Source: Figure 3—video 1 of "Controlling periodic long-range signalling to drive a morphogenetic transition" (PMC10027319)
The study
The authors image cAMP signalling and cell movement in starved Dictyostelium populations, which relay cAMP from cell to cell as waves, and use light to control where and when cells signal.

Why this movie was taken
To impose chosen pulse timings on a population. AX3 cells express bPAC, a blue-light-activated adenylyl cyclase that makes cAMP, and the cAMP reporter Flamindo2 (greyscale; dimmer when cAMP inside the cell rises). A circular patch about 100 µm across at the centre of each field was given 1 s pulses of 488 nm light over about 3 h. There are eight panels. Top two rows: constant intervals of 3.0, 3.5, 4.0, 4.5 and 5.0 min. Bottom row: three panels in which the interval shortens in 5 s steps from 5.0 to 3.5 min. A border and label turning red marks a pulse. Spinning-disk confocal, 10× objective, images every 5 s. The printed clock runs from 04:30:05 to 07:32:50 (apparently h:min:s after starvation; its zero is not stated). Scale bars 100 µm; the bottom-row fields may be at a different scale.

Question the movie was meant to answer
Does the timing of imposed cAMP pulses affect how the surrounding cells move and become arranged, and if so, how?

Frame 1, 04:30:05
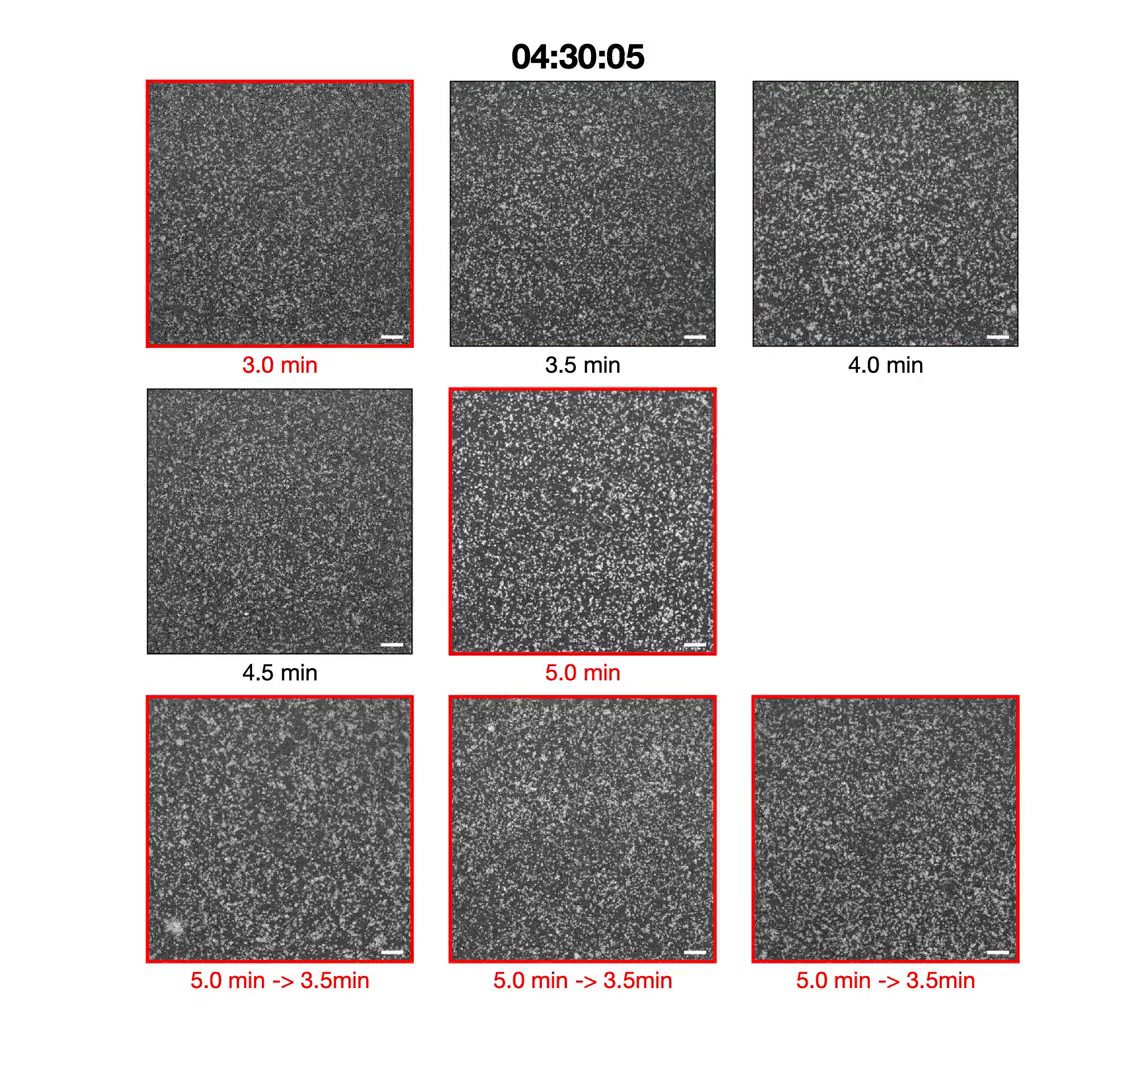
Starved Dictyostelium cells gather by relaying cAMP. Work on this system shows that extracellular cAMP binds the receptor cAR1, which makes a cell move up the gradient and, through the adenylyl cyclase ACA, make and secrete more cAMP. Receptor-pathway adaptation then leaves the cell briefly refractory while phosphodiesterases clear the signal, so cAMP travels outward as waves while cells step inward. Here bPAC lets light bypass the receptor: cells in the central patch make cAMP directly, and what they release should trigger ACA in their neighbours. The experiment asks whether cells beyond the patch can follow each imposed interval, since short ones may catch them still refractory, and whether pulse timing then shapes their movement.

At this point the populations are still unaggregated. Cells lie scattered as single cells and small clumps across every field, with no streams, mound or cleared zone around the centre. In all five populations marked as pulsed, the patch cells are slightly dimmer in Flamindo2 than cells around them, and in the three unmarked ones they are not. That fits light-made cAMP already rising, though the contrast in one frame is within ordinary cell-to-cell variation. The 5.0 min cells look brighter and more distinct, probably from differences in reporter expression, density or display, so reporter brightness should be compared over time within each population rather than between them.

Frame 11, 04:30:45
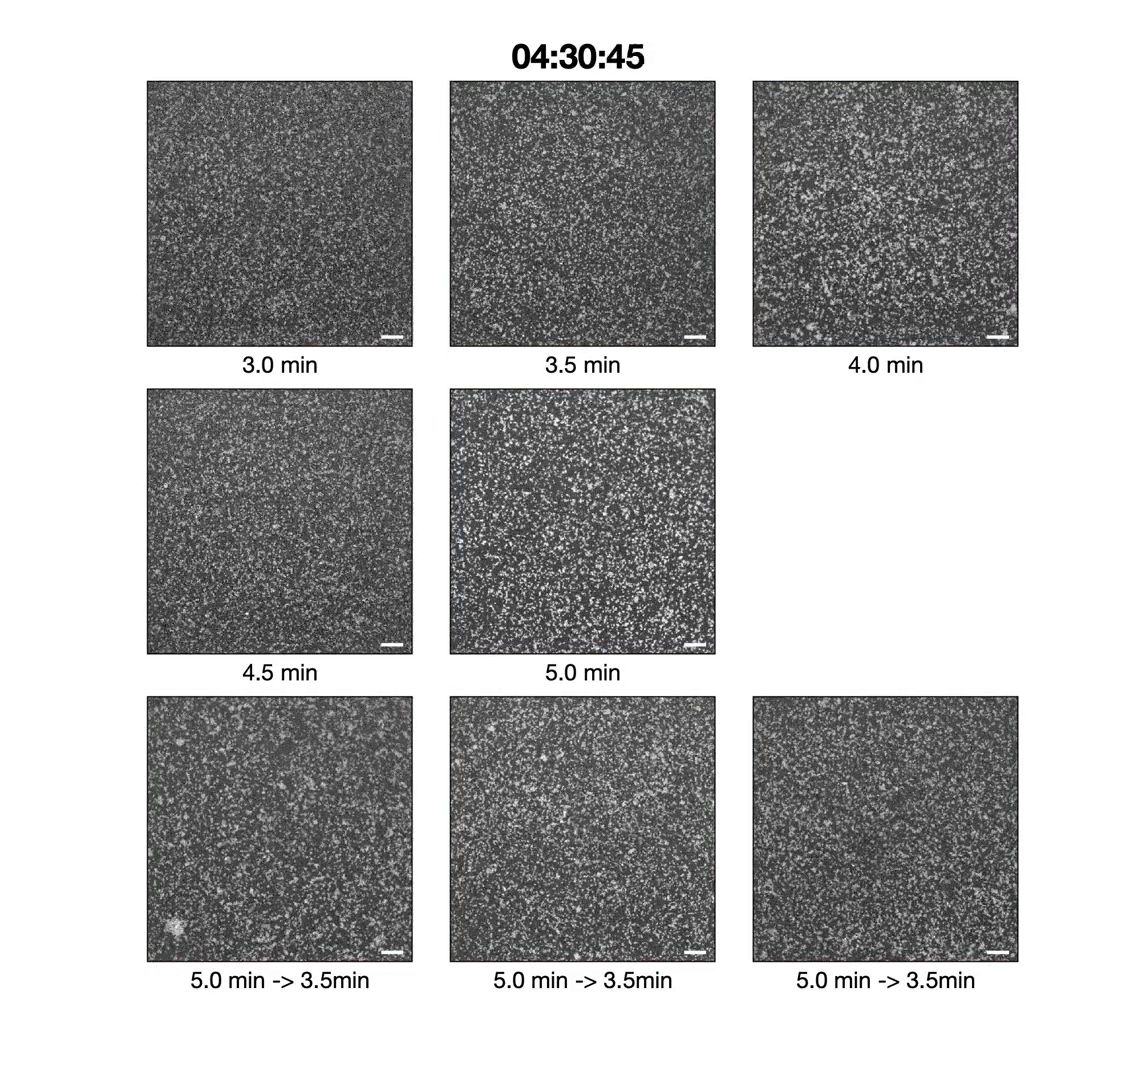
The pulsed cells have made cAMP and their neighbours are already answering. In all five populations pulsed at 04:30:05, Flamindo2 in the central patch is dim by 04:30:20, and the dimming spreads well beyond the 100 µm that were lit. It covers a disc several hundred µm wide in the 5.0 min and third shortening-interval populations, and is weaker and smaller in the 3.0 min one. The unpulsed populations show no such patch. The change is faint against the cell-to-cell variation in reporter brightness, and is best seen by comparing each field with itself.

The order fits light acting first and relay second. Patch cells respond within about 20 s, as expected if bPAC makes cAMP directly. In other work, ACA activity peaks 60 to 120 s after a receptor stimulus (PMC6345914), so the neighbours' rise may still be building, while the 5.0 min and second shortening-interval centres are already starting to recover.

The cells remain scattered without streams. At typical speeds of around 10 µm/min they would move less than about one cell length in this time, so the unchanged arrangement does not yet test pulse timing.

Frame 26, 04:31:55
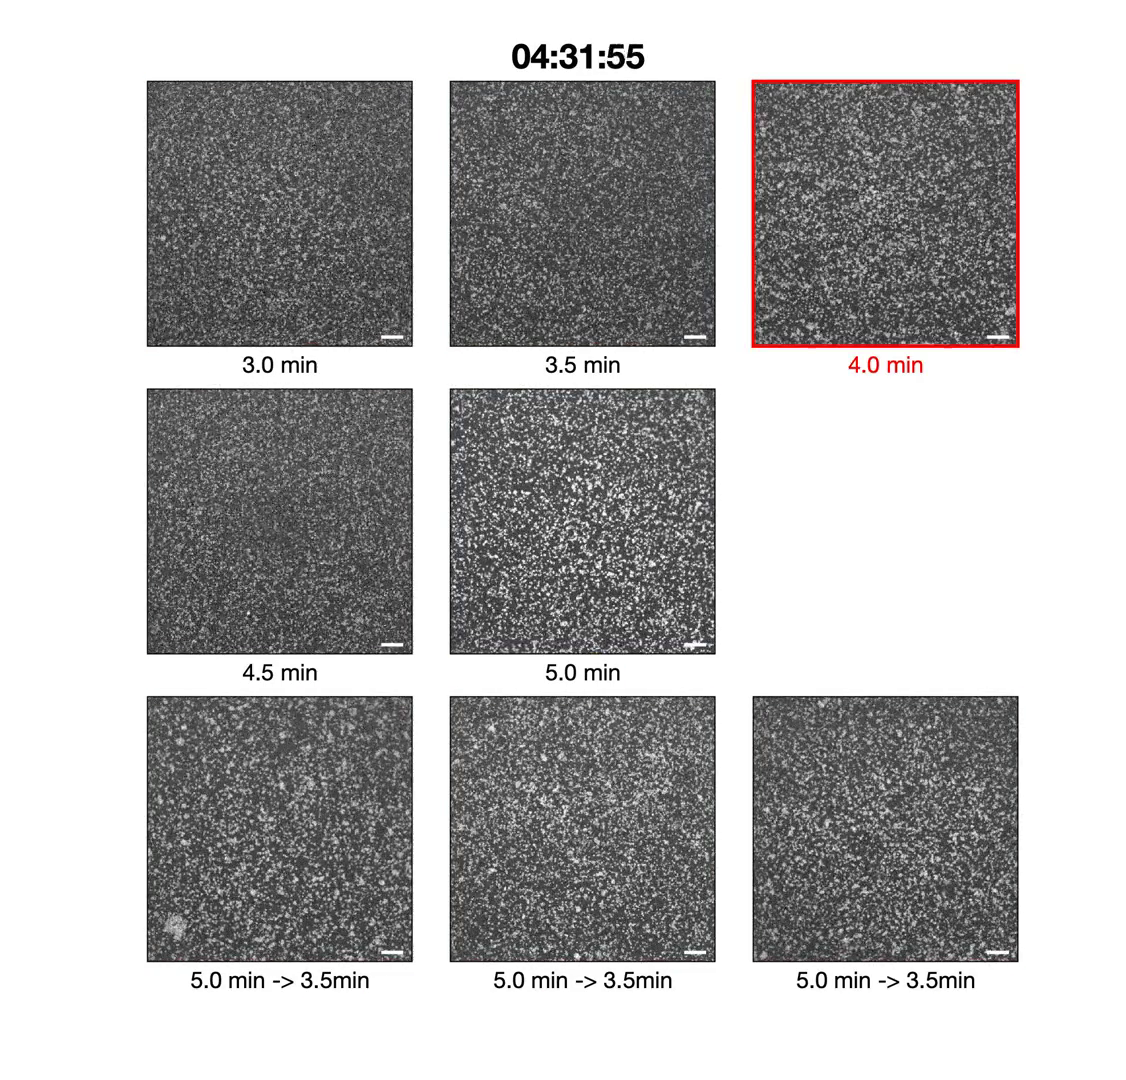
Cells beyond the patch now relay the signal as an outward wave. In the third shortening-interval population, dimming leaves the centre as a ring that reaches about 600 µm within roughly 75 to 90 s of the pulse mark, a speed near 450 µm/min, while the central cells behind it brighten. A ring that keeps travelling while its source recovers needs successive cells to make cAMP through ACA, with adaptation and phosphodiesterase ending each response. Diffusion from the patch alone would fade and slow. The 3.0 and 5.0 min and other shortening-interval centres have also recovered, with less distinct rings.

The 3.5 and 4.5 min populations respond next. Their centres dim by 04:31:35, just after the pulses their schedules place near 04:31:25, and the dimming spreads by 04:31:55. The 4.0 min cells are only now marked as pulsed and their centre is not yet dim, so it shows the patch before its response.

The populations are therefore out of step because their pulses are, not because cells fire at random. Cells remain scattered, without streams.

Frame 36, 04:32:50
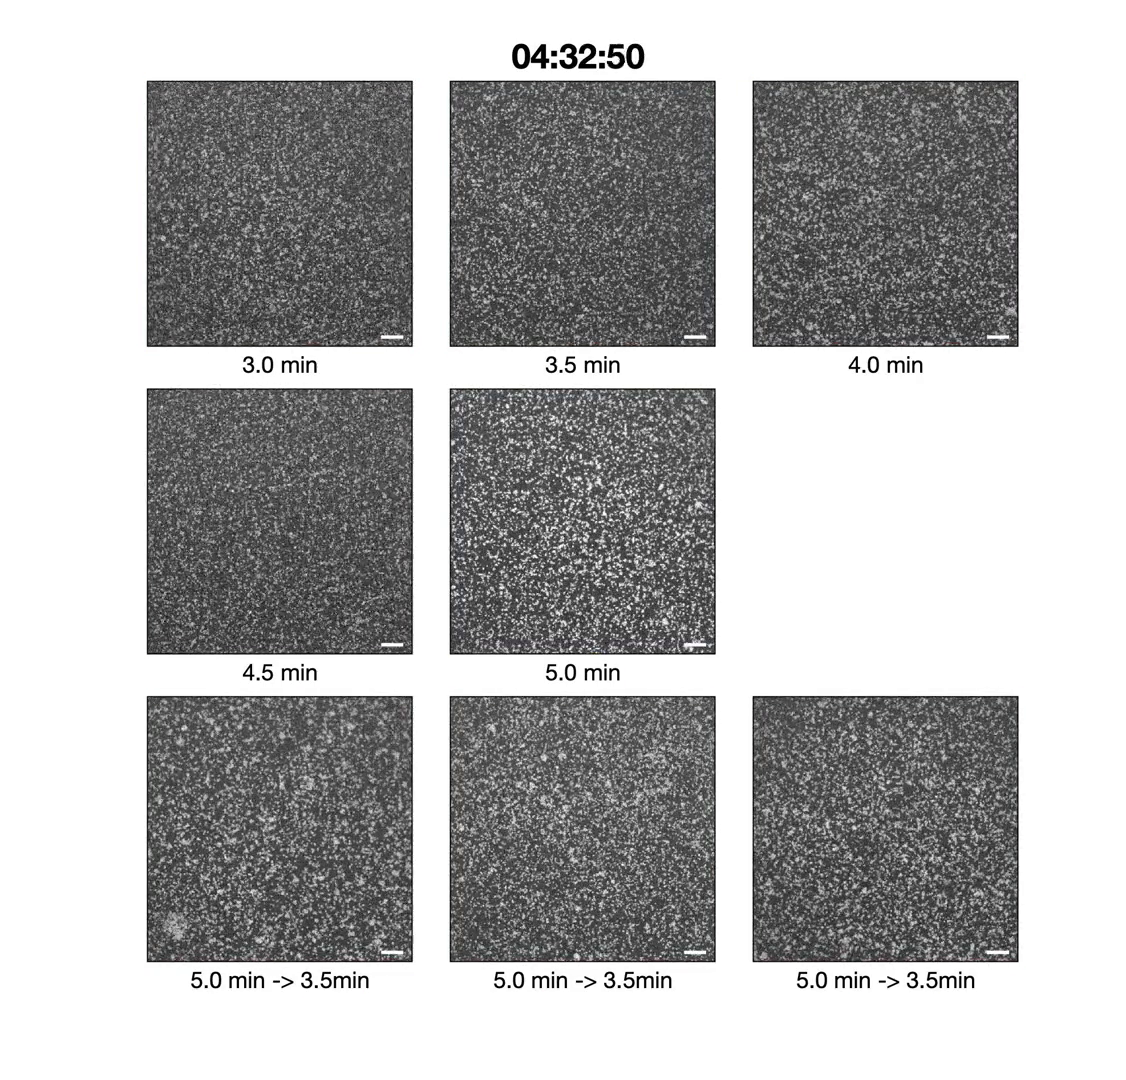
The 4.0 min population now has raised cAMP where the light was aimed. The patch, not yet dim at the 04:31:55 pulse, dims by 04:32:10 together with cells out to about 200 µm, and by 04:32:50 weaker dimming has moved farther out. The strong early centre suits cAMP made directly by bPAC, and the later spread suits relay by neighbours.

The 4.5 min population shows the next phase. Its centre, dim at 04:31:55, recovers while dimming moves outward, forming a broad ring about 400 µm from the patch by 04:32:50. The 3.5 min cells have recovered too, but no distinct ring continues outward from theirs, so relay probably fails sooner there. Weaker relay could come from lower density or less mature cells as well as from the shorter interval.

In the 5.0 min population, cells in one corner begin to dim while the centre stays bright, several hundred µm from the patch and long after its wave passed. A second, cell-driven source may lie outside that field. Cells remain scattered without streams, so it is too early to compare intervals.

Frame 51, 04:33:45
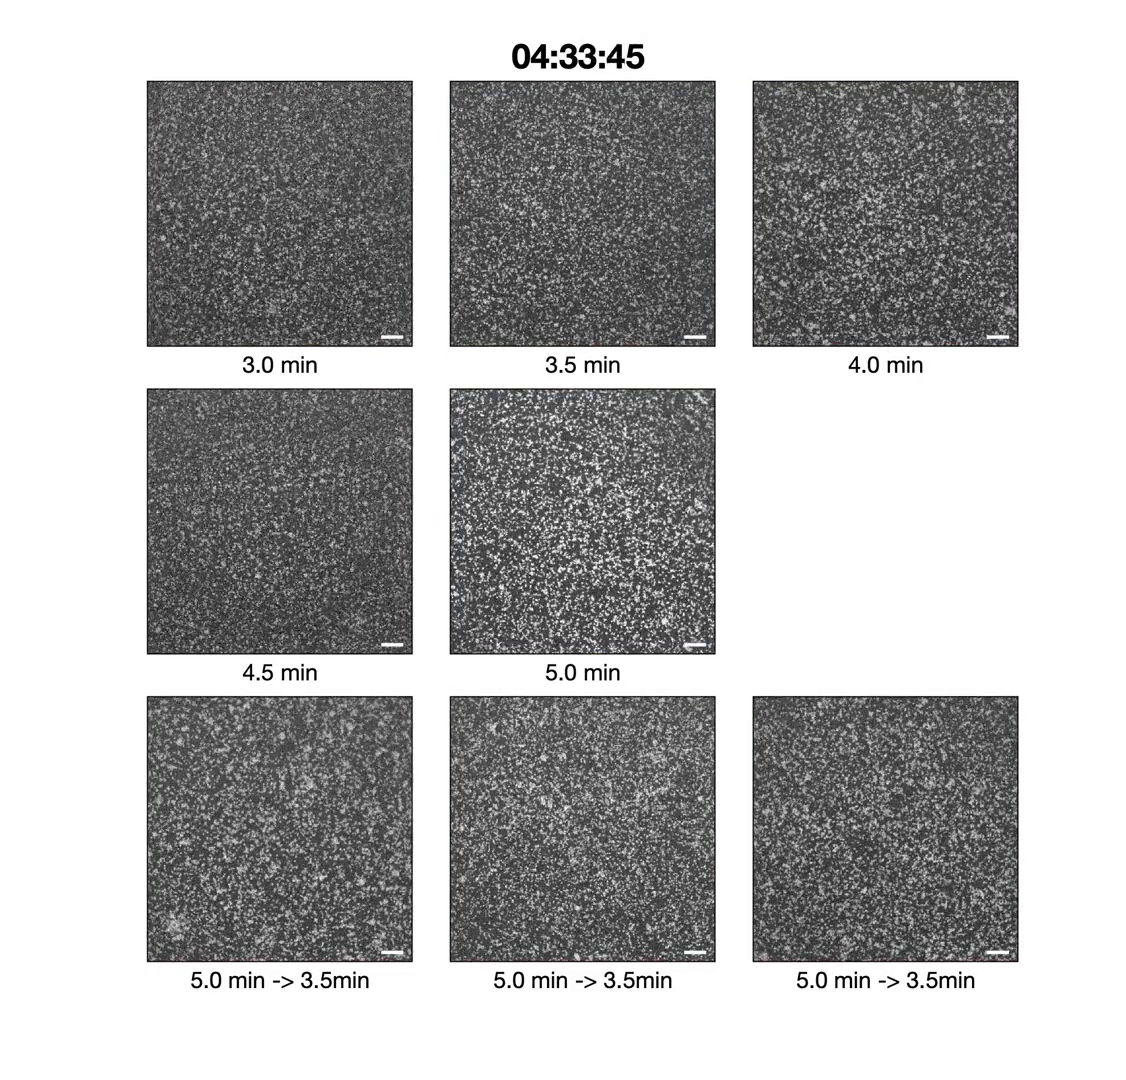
The 4.0 min population is clearing cAMP from its centre while the wave moves on. The central cells brighten from 04:33:05 and by 04:33:45, 110 s after their pulse, stand out inside a dimmer ring 300 to 450 µm away. The rise ends in the patch probably as bPAC activity decays in the dark and phosphodiesterases degrade cAMP, with adaptation of ACA ending the relayed response. The 4.5 min ring has widened likewise toward the field edge.

The 3.0 min cells receive their second pulse. Their centre dims again by 04:33:05, but over a smaller area than after the first pulse, and outer cells show no clear response. Neighbours may still be refractory only 3 min after the last stimulus, though one pulse cannot settle this.

In the 5.0 min population, dimming in one corner has grown while cells around the centre stay bright. That pattern suits cell-driven cAMP entering from beyond the field better than a wave spreading from the patch. Cells remain scattered without streams, so pulse timing has not yet visibly shaped their arrangement.

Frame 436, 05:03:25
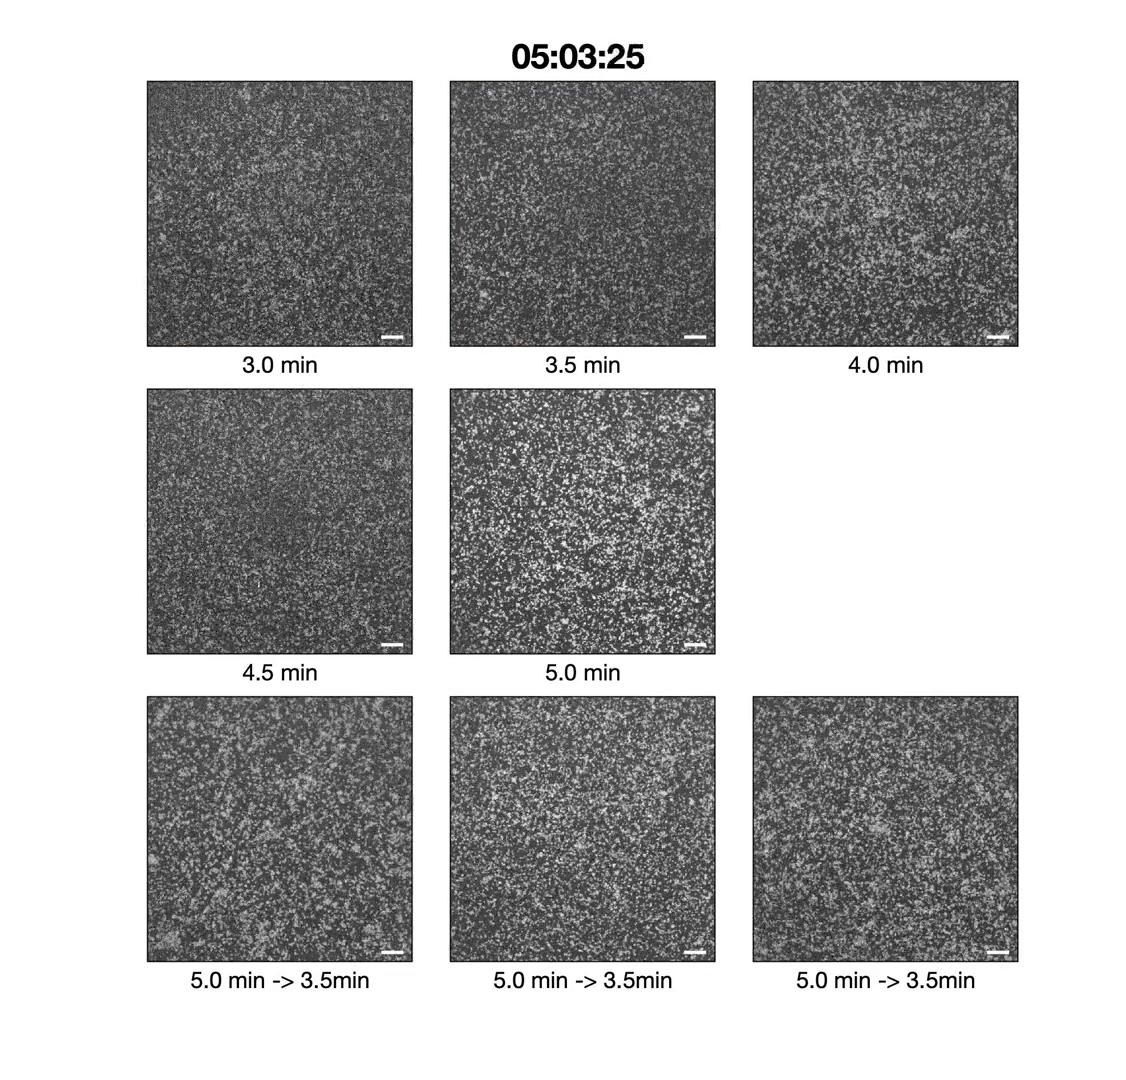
The populations relay the patch signal farther and more strongly than half an hour ago. After the 05:00:05 pulse, the 5.0 min cells at the centre dim in Flamindo2 within about 20 s. By 05:01:55 they have recovered to a bright disc several hundred µm wide inside a dimmer surround, and that disc widens until the field is nearly even again. Response strength a few hundred µm from the patch has grown roughly one and a half times in the 4.0 and 5.0 min and third shortening-interval populations, as expected if cAR1 and ACA rise with development, perhaps helped by the pulses.

The 3.0 min cells show a limit on timing. Their patch dims with almost every pulse, but outer cells fire only about every 5.5 min, roughly every second pulse. The 04:53:55 pulse sends a ring to the field edge, and the 04:56:55 pulse stays local. Neighbours probably remain refractory when alternate pulses arrive.

In the third shortening-interval population, the centre starts to dim about 20 s before the 05:00:05 mark, so its cells may sometimes fire ahead of the light.

Small clumps persist, but no streams or cleared zones have formed, so signalling has organised before cell position.

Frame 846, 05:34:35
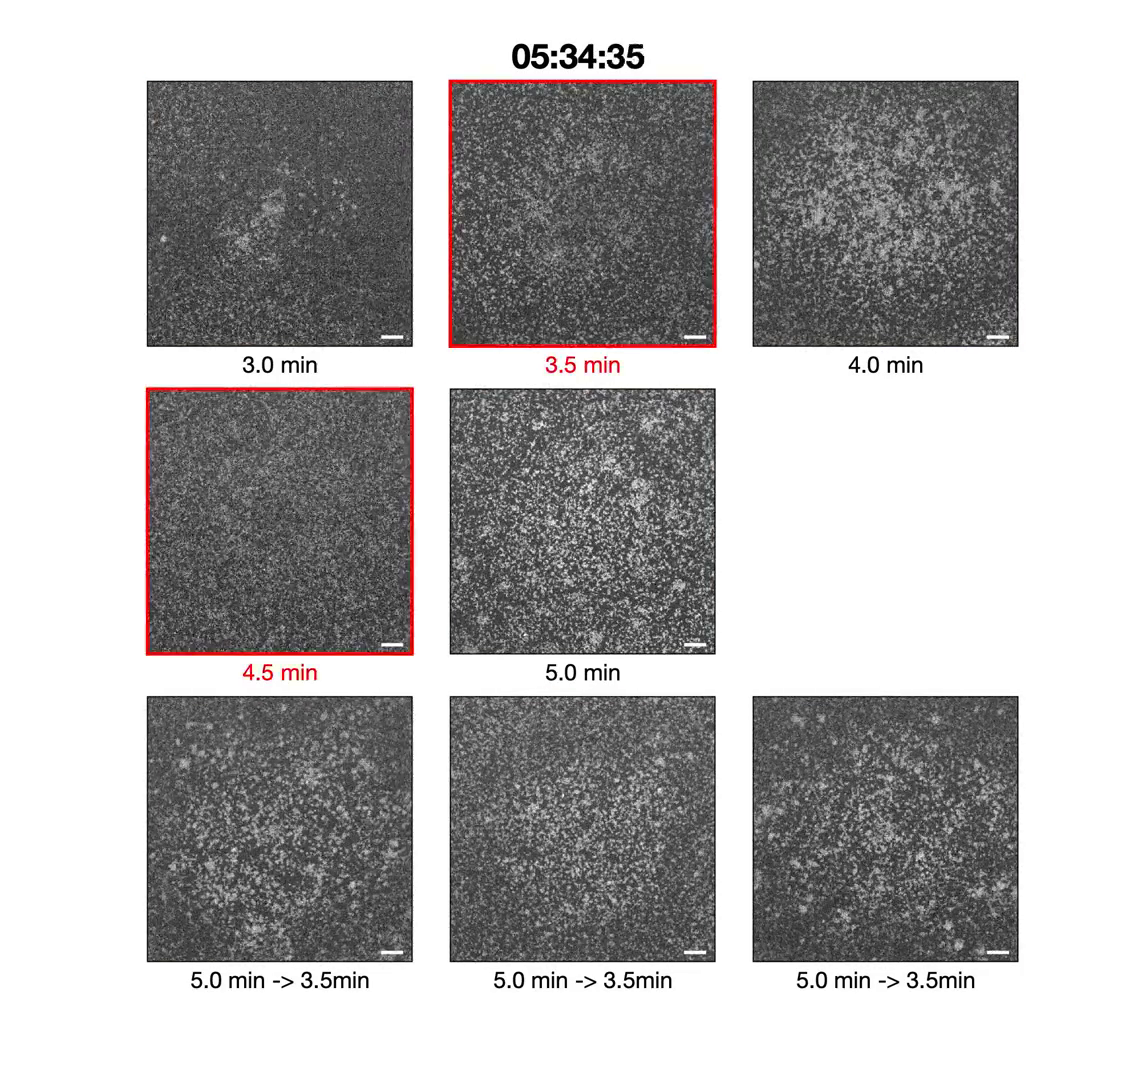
Most populations now turn each light pulse into a wave that sweeps most of the field. The shortening-interval cells show this best: after their 05:32:45 pulse the centre dims in Flamindo2 within about 20 s, dimming reaches several hundred µm by 55 s, and central cells have recovered by 90 s while outer cells are still dim. The waves are stronger than half an hour ago, so more cells probably respond together, as expected if cAR1 and ACA keep rising. The waves of the 3.5 min cells are the exception in range: they match every pulse but fade about 400 µm from the patch. Outer 3.0 min cells still fire more slowly than their light, every 5 min or so, and cells nearer the patch are beginning to join that slower rhythm.

Cell position is beginning to follow. In the 5.0 min and first and third shortening-interval fields, cells gather into scattered clumps, while the 3.0 min cells form one elongated cluster near the patch. The cluster stays visible between waves, so it probably reflects cell density as well as low cAMP. Timing may explain these contrasts, though starting density could too. No continuous streams have formed.

